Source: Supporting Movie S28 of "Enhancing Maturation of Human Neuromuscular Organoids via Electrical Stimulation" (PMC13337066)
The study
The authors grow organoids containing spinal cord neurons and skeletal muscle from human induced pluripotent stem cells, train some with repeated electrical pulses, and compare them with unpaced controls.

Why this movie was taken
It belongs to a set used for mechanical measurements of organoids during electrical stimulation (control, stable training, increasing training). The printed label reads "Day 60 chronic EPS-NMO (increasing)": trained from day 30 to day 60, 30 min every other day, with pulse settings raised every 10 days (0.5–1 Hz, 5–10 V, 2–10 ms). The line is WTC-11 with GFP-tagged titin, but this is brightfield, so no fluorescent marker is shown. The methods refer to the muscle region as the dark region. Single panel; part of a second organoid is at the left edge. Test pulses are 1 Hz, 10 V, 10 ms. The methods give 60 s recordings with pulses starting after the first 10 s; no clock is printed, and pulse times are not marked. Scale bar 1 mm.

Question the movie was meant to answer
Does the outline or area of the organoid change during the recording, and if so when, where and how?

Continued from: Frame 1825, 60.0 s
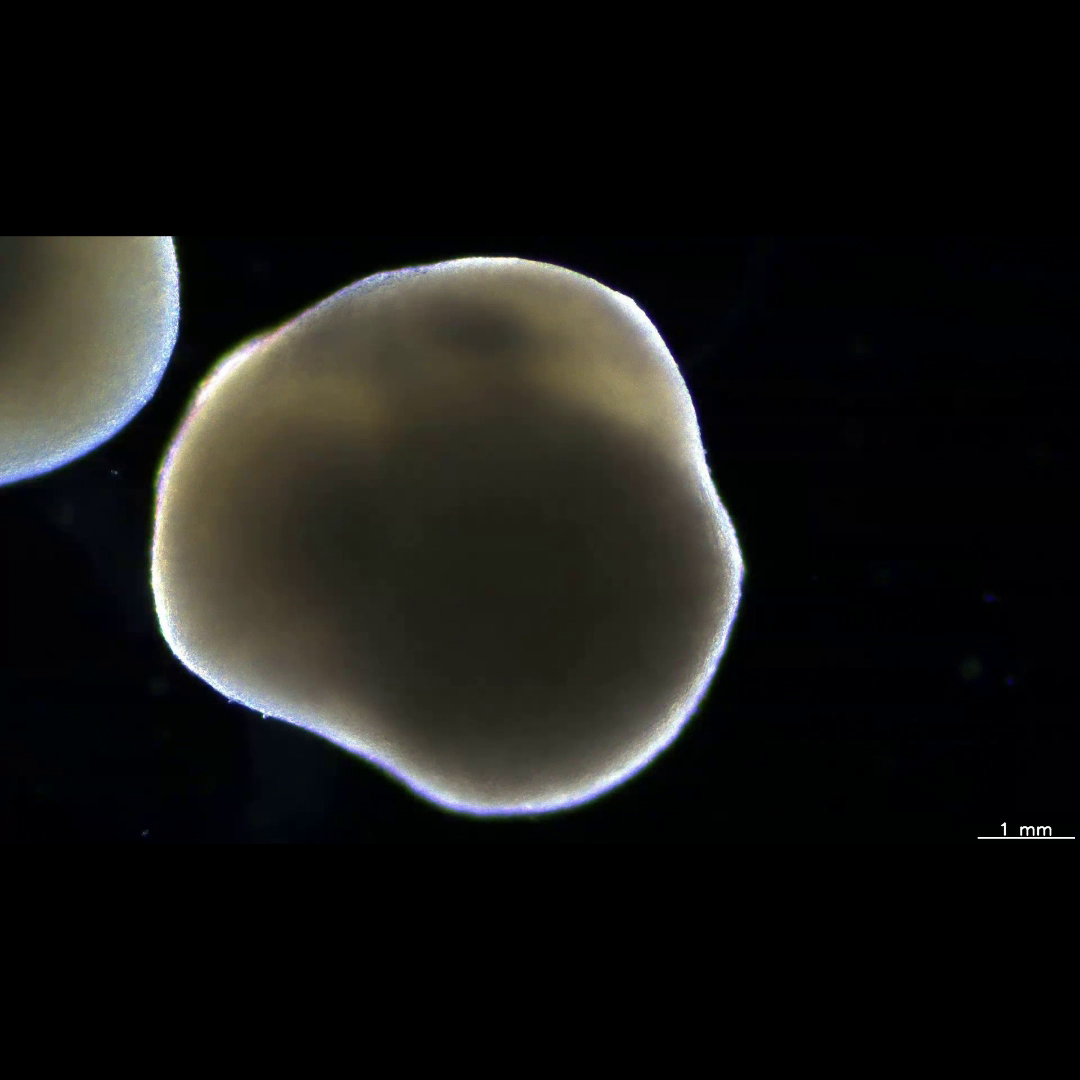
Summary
The organoid couples spinal cord neurons to skeletal muscle. A field pulse can fire motor axons or depolarise fibres directly; calcium release then lets actin and myosin shorten the sarcomeres. Without tendons, the muscle shows its force only by deforming surrounding tissue. From 0 to 10.5 s it gave no twitch, and the organoid only slid by about 10 micrometres. The caption appears at 10.4 s, and from just after 10.5 s the muscle twitched about once a second to the end, 51 times, without a missed beat. Each twitch pulled in the indentation above the right-hand prominence and the upper-left shoulder, near the boundary of pale and dark tissue, and pushed the lower rim outward. The pull peaked within about 0.26 s and relaxed over the next 0.6 to 0.7 s. Twitches stayed separate, without build-up of force. Movement at the indentation fell from nearly 70 micrometres on the first beat, through about 37 at 13 to 20 s, to about 25 at the end.

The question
Yes, the outline changes, although area hardly does. Change starts between 10.5 and 10.65 s and repeats at about 1 Hz. The right-hand indentation moves in by nearly 70 micrometres on the first beat and 21 to 43 later; the lower-right rim moves out by about 20 to 44, the upper-left shoulder in by 11 to 41, and the prominence tip stays nearly still. Some of each beat is a shift of the whole organoid, 12 to 26 micrometres toward its lower pole, but the shape also changes. The measurable two-thirds of the outline encloses an area that stays within about 0.5% of baseline and rises slightly at peak. A lasting change also begins with pacing: the right-hand indentation stays about 40 micrometres inside its baseline between beats, easing to about 30 by 55 s. Slide and rotation explain part of this; residual tone is possible. Out-of-plane movement is not measured.

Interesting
First, the tissue tightens like a belt near the pale–dark boundary and bulges below it. Fibres aligned along that boundary could cause this; confidence is moderate for the pattern and low for the alignment. Titin-GFP imaging of fibre direction would test it. Outline shape is a more sensitive readout than total area.

Second, the unpaced-control and stable-training organoids in the companion recordings (Movies S26 and S27) also deform at 1 Hz, so following the pacing is not peculiar to this training. The control's rim moved least, but one organoid each, in different orientations, cannot establish a training effect. In another unpaced control (Movie S11), paced beats continued under the curare label, at the same rhythm but smaller. Direct fibre excitation is therefore plausible, though the stated dose is only 10 nM and may not block every junction. Repeating this with a saturating blocker, and separately blocking myosin, would separate nerve-driven twitch, direct excitation and passive motion.

Third, particles far from the organoid drift steadily at about 9 to 14 micrometres per second before and during pacing, which suggests background flow. One nearer the prominence is almost still before pacing and moves at roughly 2 to 3 micrometres per second in its first 15 s. Beating might stir the nearby medium, but one particle is weak evidence; tracking many with pulses on and off would test it.

